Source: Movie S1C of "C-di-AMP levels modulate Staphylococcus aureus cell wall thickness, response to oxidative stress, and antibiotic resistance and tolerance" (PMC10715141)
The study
The authors compare the MRSA strain LAC* with mutants in the enzymes that make c-di-AMP (DacA) or break it down (GdpP, Pde2), and test growth, oxidative stress response, cell wall and antibiotic susceptibility.

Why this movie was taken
It is the representative movie of the ΔgdpP mutant, which lacks the membrane-bound c-di-AMP phosphodiesterase; companion movies show the wild type, dacA G206S and ΔgdpP/Δpde2. Cells grow at 37°C without antibiotic in a mother-machine microfluidic device: narrow chambers (25 µm long, 1.2–1.6 µm wide, 0.93 µm high) set perpendicular to a flow channel supplying fresh TSB with 0.01% Tween20. Cells had 4–5 h to recover from loading before imaging. Phase contrast, 100× objective, no fluorescent marker. Cyan boxes are not explained; they probably mark filled chambers detected for analysis. One image every 2 min for about 5 h; printed clock (h:min) 00:00 to 04:58. Scale bar 10 µm.

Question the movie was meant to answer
How large are single cells of this strain, and how much time passes between their divisions?

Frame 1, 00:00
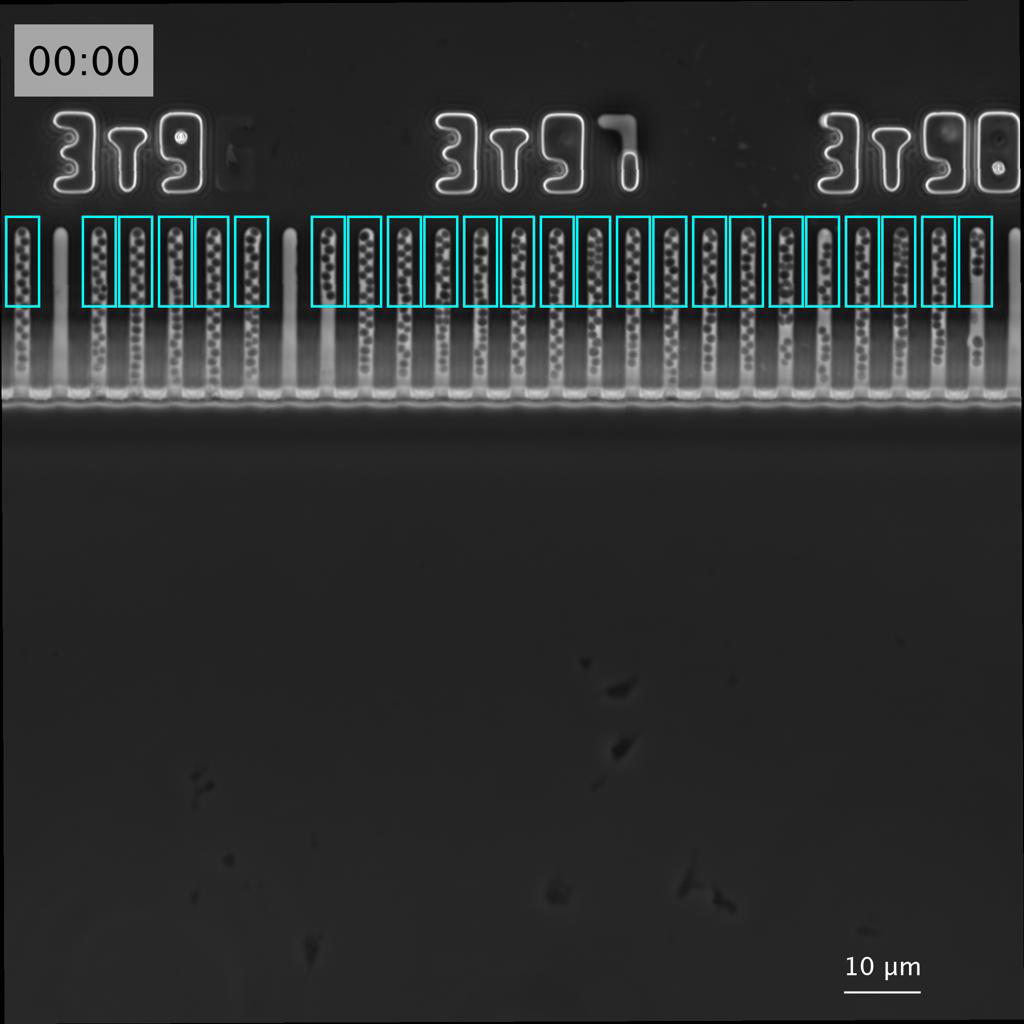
These phase-dark spheres are *Staphylococcus aureus* cells lacking GdpP, the membrane enzyme that hydrolyses c-di-AMP. DacA makes this messenger from ATP. Without GdpP the cells should hold more of it, although Pde2 remains. In other work, c-di-AMP restrains potassium and osmolyte uptake, which may lower turgor (PMC13532199), and *gdpP* mutants were 13–22% smaller than their parents (PMC3164647). A coccus normally enlarges, builds a septum across its middle and splits into two hemispheres that round up. Here fresh broth diffuses in from the flow channel, while growth at the closed end should push surplus progeny out of the mouth, where flow removes them. That keeps cells in steady growth, so the movie can measure their size and the interval between divisions.

Most chambers already hold many cells, roughly 1.1 µm across, staggered in a zigzag because the chamber is slightly wider than one coccus. Such packing suggests the mutant multiplied during recovery, though one frame cannot show growth. Touching pairs may be recent sisters or just neighbours. A few chambers are empty. One next to an empty chamber holds only eight cells in its inner half, and one near the edge has six at its closed end, a gap, then a few nearer the mouth, so both have room to grow. Nearly all cells look intact and dark, with no obvious widespread lysis.

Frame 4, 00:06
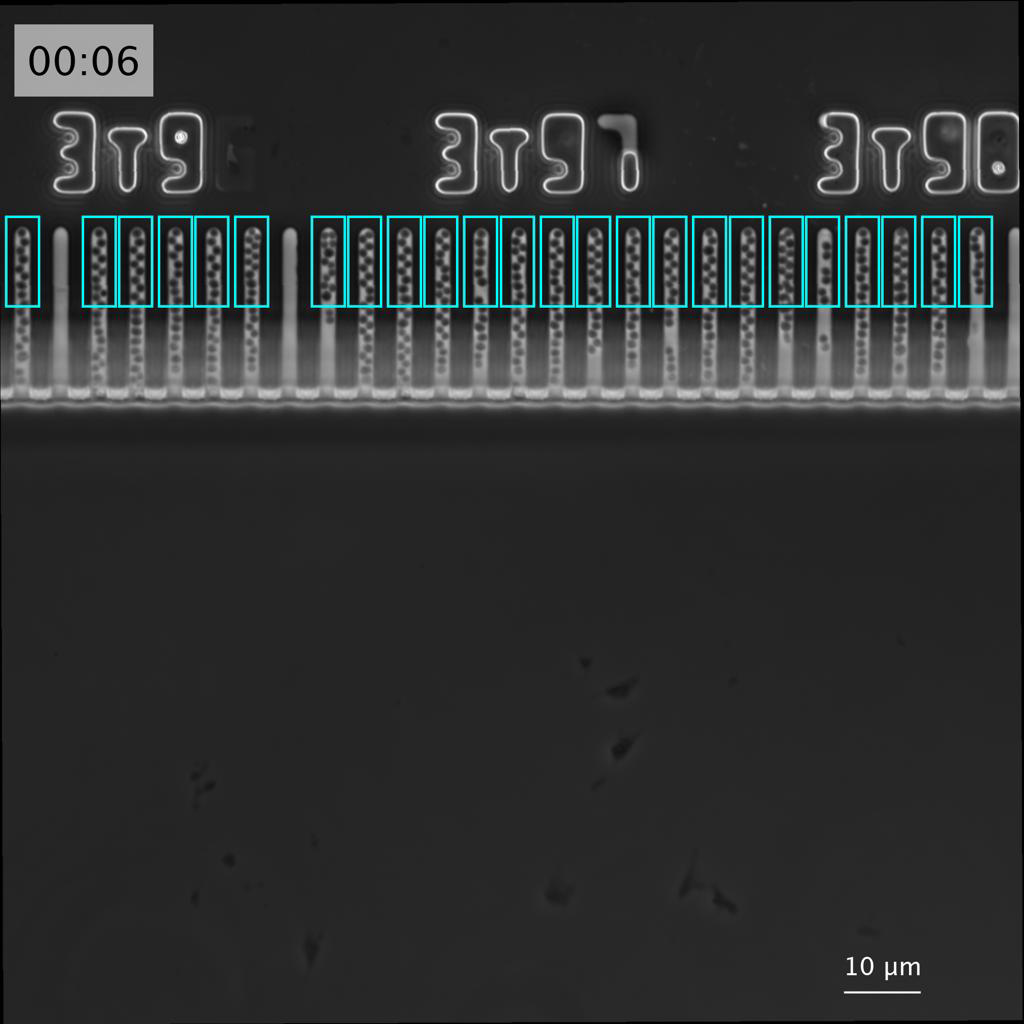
The mutant is dividing while it loses cells at the mouths. In the half-filled chamber next to an empty one, eight cells at 00:00 become about thirteen by 00:06, as single dark cells give way to pairs of smaller cells lying side by side, and the group reaches about 3 µm further out. In the sparse edge chamber, the two outermost of six closed-end cells look like two cross-wise stripes at 00:02 and are four separate cells by 00:04. The stripes are therefore daughter pairs lying abreast, before they settle into the zigzag. The closed-end cell of the half-filled chamber is itself single at 00:04 and a pair at 00:06, so one birth can be timed to within two minutes.

Shedding is also visible. The few cells near the edge chamber's mouth have disappeared by 00:04, and flow probably carried them off. In another sparsely filled chamber most outer cells go within two minutes, then a pair separates from the inner group and moves toward the mouth. *S. aureus* has no flagella, so these shifts are passive, from pushing neighbours, Brownian motion or flow at the mouth.

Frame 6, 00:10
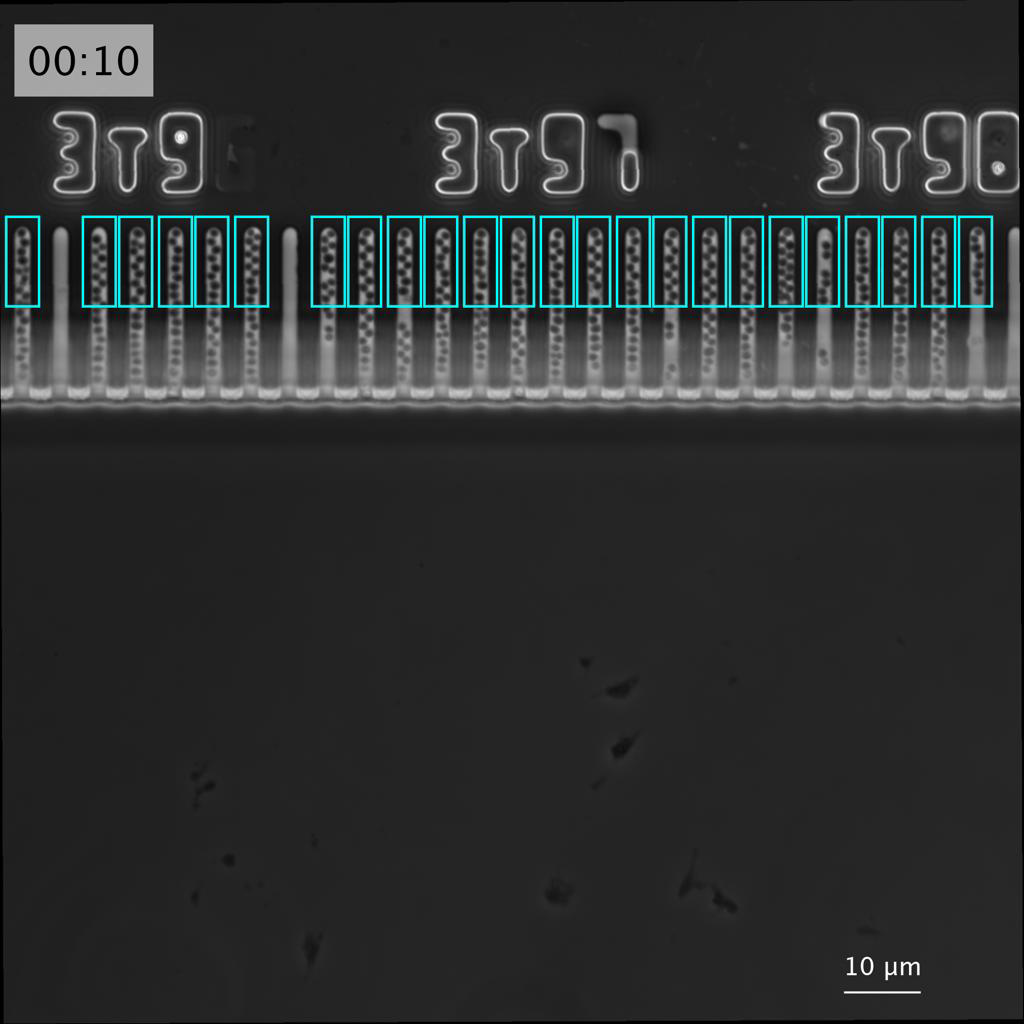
The mutant keeps adding cells at the closed ends and losing them at the mouths. The half-filled chamber next to an empty one now holds about fourteen cells, after eight at the start, with its outermost pair a little further toward the mouth. In a crowded chamber near the edge, the inner cells lie two abreast in an almost regular double row of small cells from 00:06 to 00:10, as expected if many of them divided within a few minutes of each other. Such arrays are stable over several frames.

The closed-end group of the sparse edge chamber keeps its eight cells and barely lengthens, since these newborn cells have yet to enlarge. In one chamber that held a separate cluster near its mouth, only a cell or two remain by 00:10, probably because flow took the others.

The detached pair in the sparsely filled chamber drifts another 1–2 µm outward with its two cells still side by side. They may be sisters whose shared wall still holds them by a hinge, though two neighbours drifting together would look the same. Cells elsewhere stay dark and intact.

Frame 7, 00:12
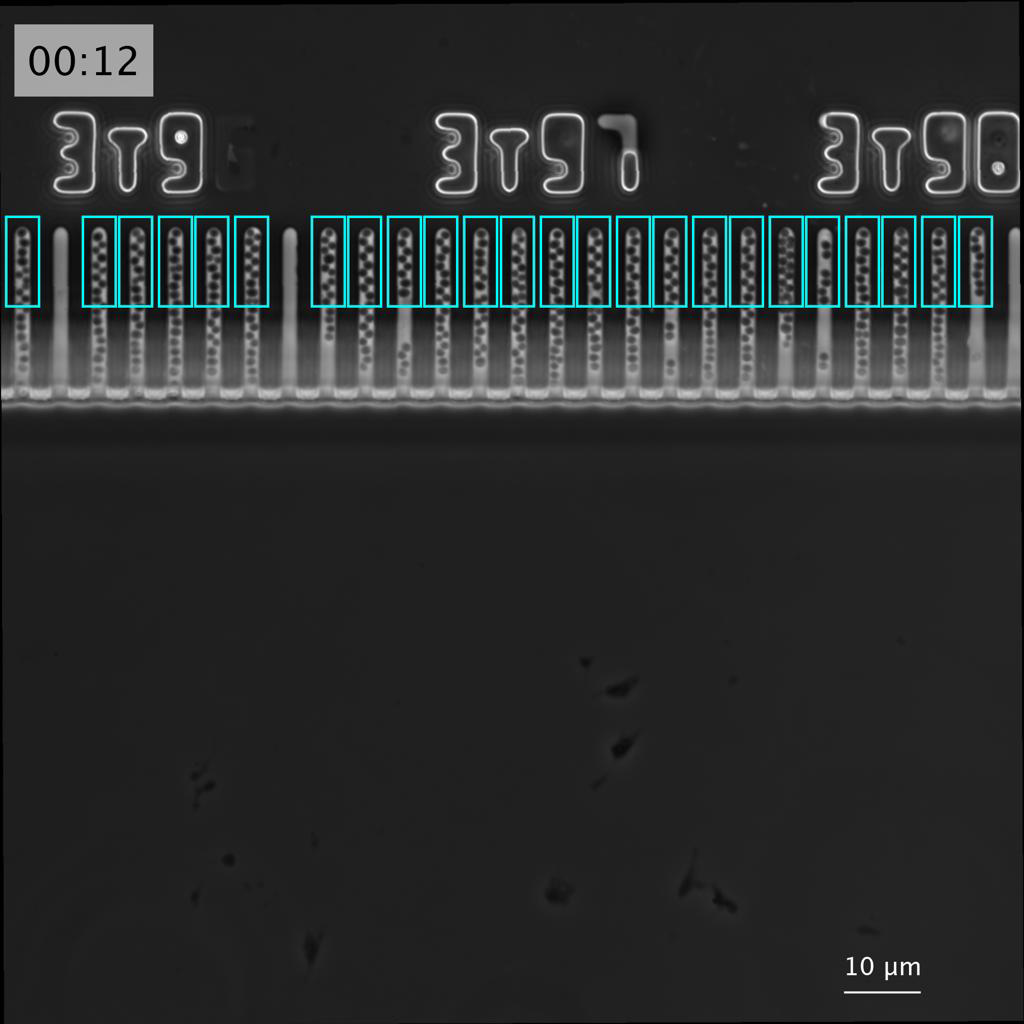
The ΔgdpP mutant's outer cells keep turning over, while the packed cells behind grow in place. In a chamber left of the middle of the row, the cluster near the mouth has shrunk to a few cells, with a clear gap opening behind it. Flow probably carried the missing cells off within two minutes, too abrupt a drop to reflect the population's growth rate. The two cells at the edge of that gap are now the largest in their column, so they are probably close to division.

The detached pair in the sparsely filled chamber moves out by only about half a micrometre, its two cells still touching. That persistence fits sisters joined by uncut wall, but does not prove it. In another chamber, the outermost pair realigns along the chamber and lies no nearer the mouth, so Brownian jostling acts alongside any outward push.

The striped chamber beside the detached pair's has looked this way since 00:06. Its stripes resolve into small cells two abreast, so they are recent daughters that have not yet slid into a zigzag, not motion blur. No cycle begun in the movie is complete yet, and most cells stay dark and intact.

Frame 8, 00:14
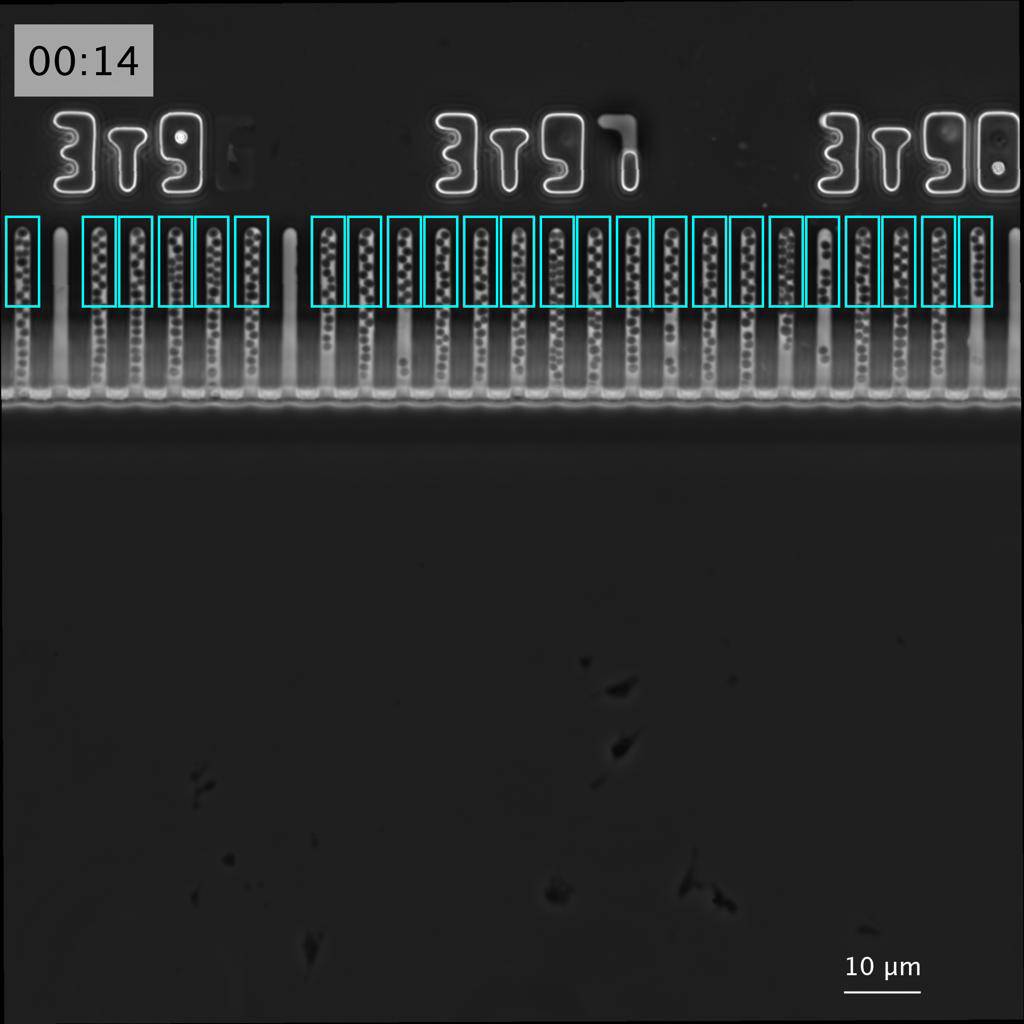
The mutant's cells divide within this two-minute step while loose outer cells are still being shed. In the chamber left of the middle that had kept a few cells near its mouth, only one or two remain by 00:14. Behind the gap, the two largest cells at the end of the packed group are replaced by four smaller ones, so both have split at almost the same time. Near the middle of the row the cell at one closed end also gives way to a pair, and several cells deeper in that column lie two abreast. These closed-end births can be timed, because such cells have nowhere to go and keep their place until the next split.

In another chamber the outermost cell lies about 1 µm further out, and several crowded columns also reach slightly closer to their mouths, within the range of passive shuffling. The detached pair now sits slightly further inward, still side by side, which shows its outward drift was not steady and makes Brownian motion or local flow likelier than pushing.

The chamber striped at 00:12 is still striped, and another joins it. Persistent arrays of small paired cells mean locally synchronized division. The mutant's cells otherwise stay dark and intact.

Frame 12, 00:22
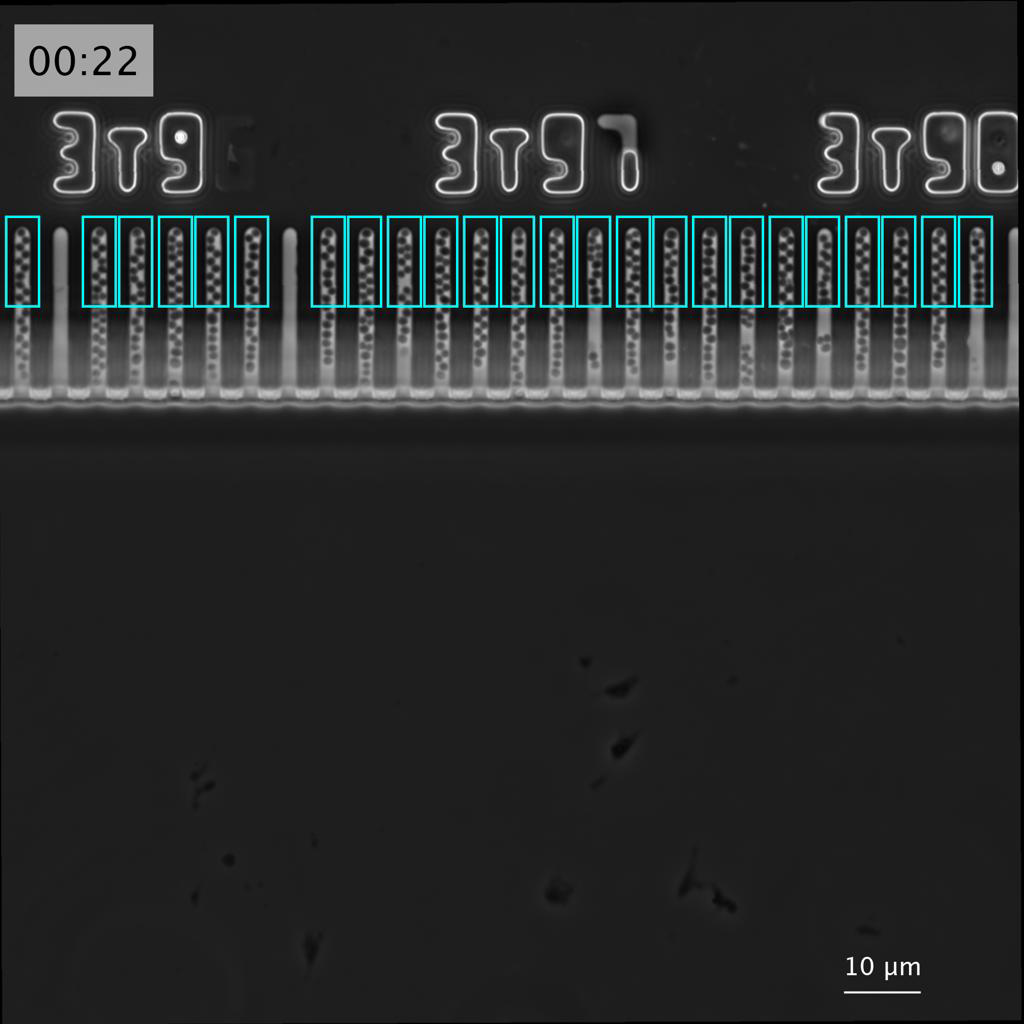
A wave of division passes through the sparsely filled chamber, where single cells can be followed. It holds six inner cells and the detached pair at 00:16; one inner cell splits by 00:18 and most of the others by 00:22, giving ten inner cells, the last two of them still large and whole. In the detached pair, the inner cell is replaced by two small cells abreast at 00:22 while its partner stays whole, making three. These neighbours divide within minutes of each other, but not in the same step. In other work, *S. aureus* daughters pop apart in under 2 ms, often staying joined by a hinge (PMC7427965), so each split fits between two frames and leaves touching pairs. Division itself does not lengthen the group at once: it cuts existing volume in two, and the daughters then rearrange.

Elsewhere the cells at two other closed ends split between 00:18 and 00:22. Loss at the mouths continues: one crowded chamber thins to about four outer cells by 00:20, then roughly two by 00:22. Births are now dated in several chambers, so each interval needs only the same cell's next split.

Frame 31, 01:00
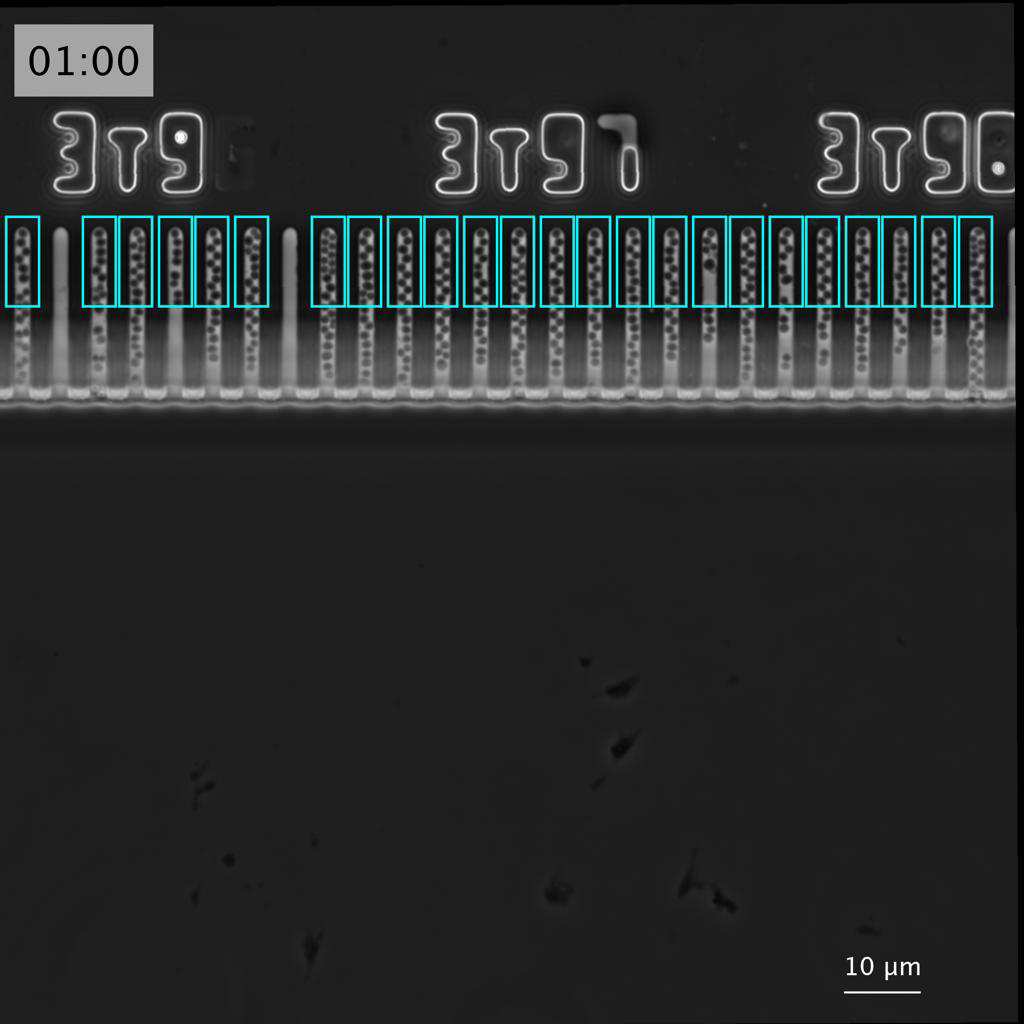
The mutant completes its first followed cell cycles. Cells at five closed ends, which keep their place between splits, give first intervals of 22–32 min. In the half-filled chamber next to an empty one, the closed-end cell born at 00:06 splits at 00:34 and its successor at 01:00. In the sparsely filled chamber, two large cells become four by 00:24; the resulting twelve cells hold their positions, enlarge, and divide between about 00:44 and 00:54. The detached cluster leaves before this: only two of its cells are near the mouth at 00:24, and they are gone by 00:26. The edge chamber fills from its inner half to its mouth, although some small, pale cells near the opening could have entered from the channel.

Shedding continues in bulk elsewhere. One full chamber right of the middle opens a gap by 00:36, and a chamber left of the middle loses its outer cells by 00:56. At the inner edge of the first gap sits an unusually large cell, about 1.8 µm wide, still whole at 01:00. Between 00:32 and 00:34 a dark cell beside it becomes a pale smudge, probably a single cell lysing. The large cell's width could wedge it against the walls while others slide out.

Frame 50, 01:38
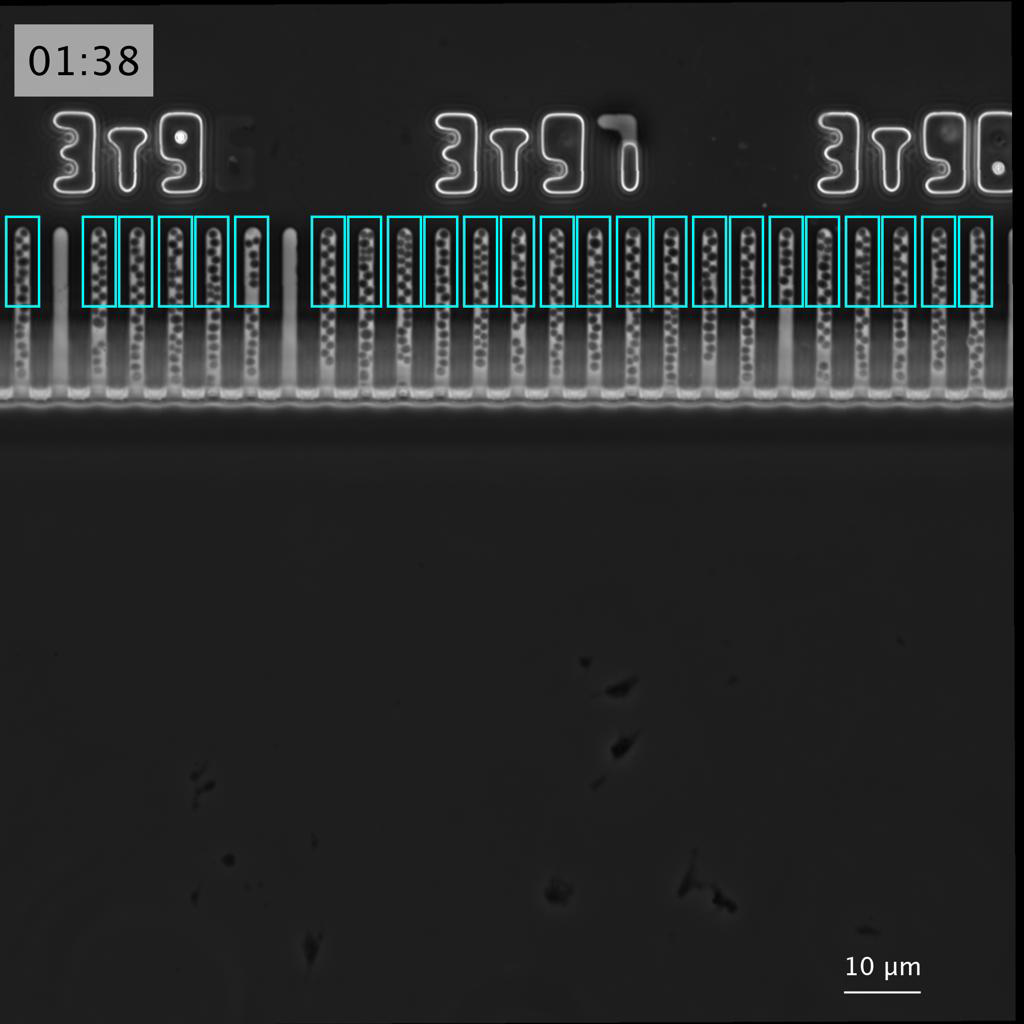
The ΔgdpP mutant keeps repopulating chambers, and deep survivors show how. In a chamber toward the right edge, swept down to four closed-end cells by 01:10, each survivor splits between 01:14 and 01:20, giving eight that then enlarge without loss until 01:38. In a left-hand chamber, eight inner cells at 01:00 divide at about 01:12–01:22 and number about sixteen by 01:34, after which another wave starts; its closed-end cell splits at 01:16 and 01:38. Successive splits at other closed ends are again mostly 22–28 min apart, so 38 minutes is about one and a half cycles. Column length only doubles because cells also pack two abreast and leave at the mouth. Two empty chambers stay empty, which makes entry from the channel a less likely source of the new cells.

The large dark cell right of the middle splits into two large daughters between 01:06 and 01:08. It had stayed whole for at least 34 minutes, so its division was late but not blocked. The gap beside it closes at the same time, as outer cells slide inward. Farther left, another full column breaks open. These losses remove many lineages, but those at the closed ends usually continue.

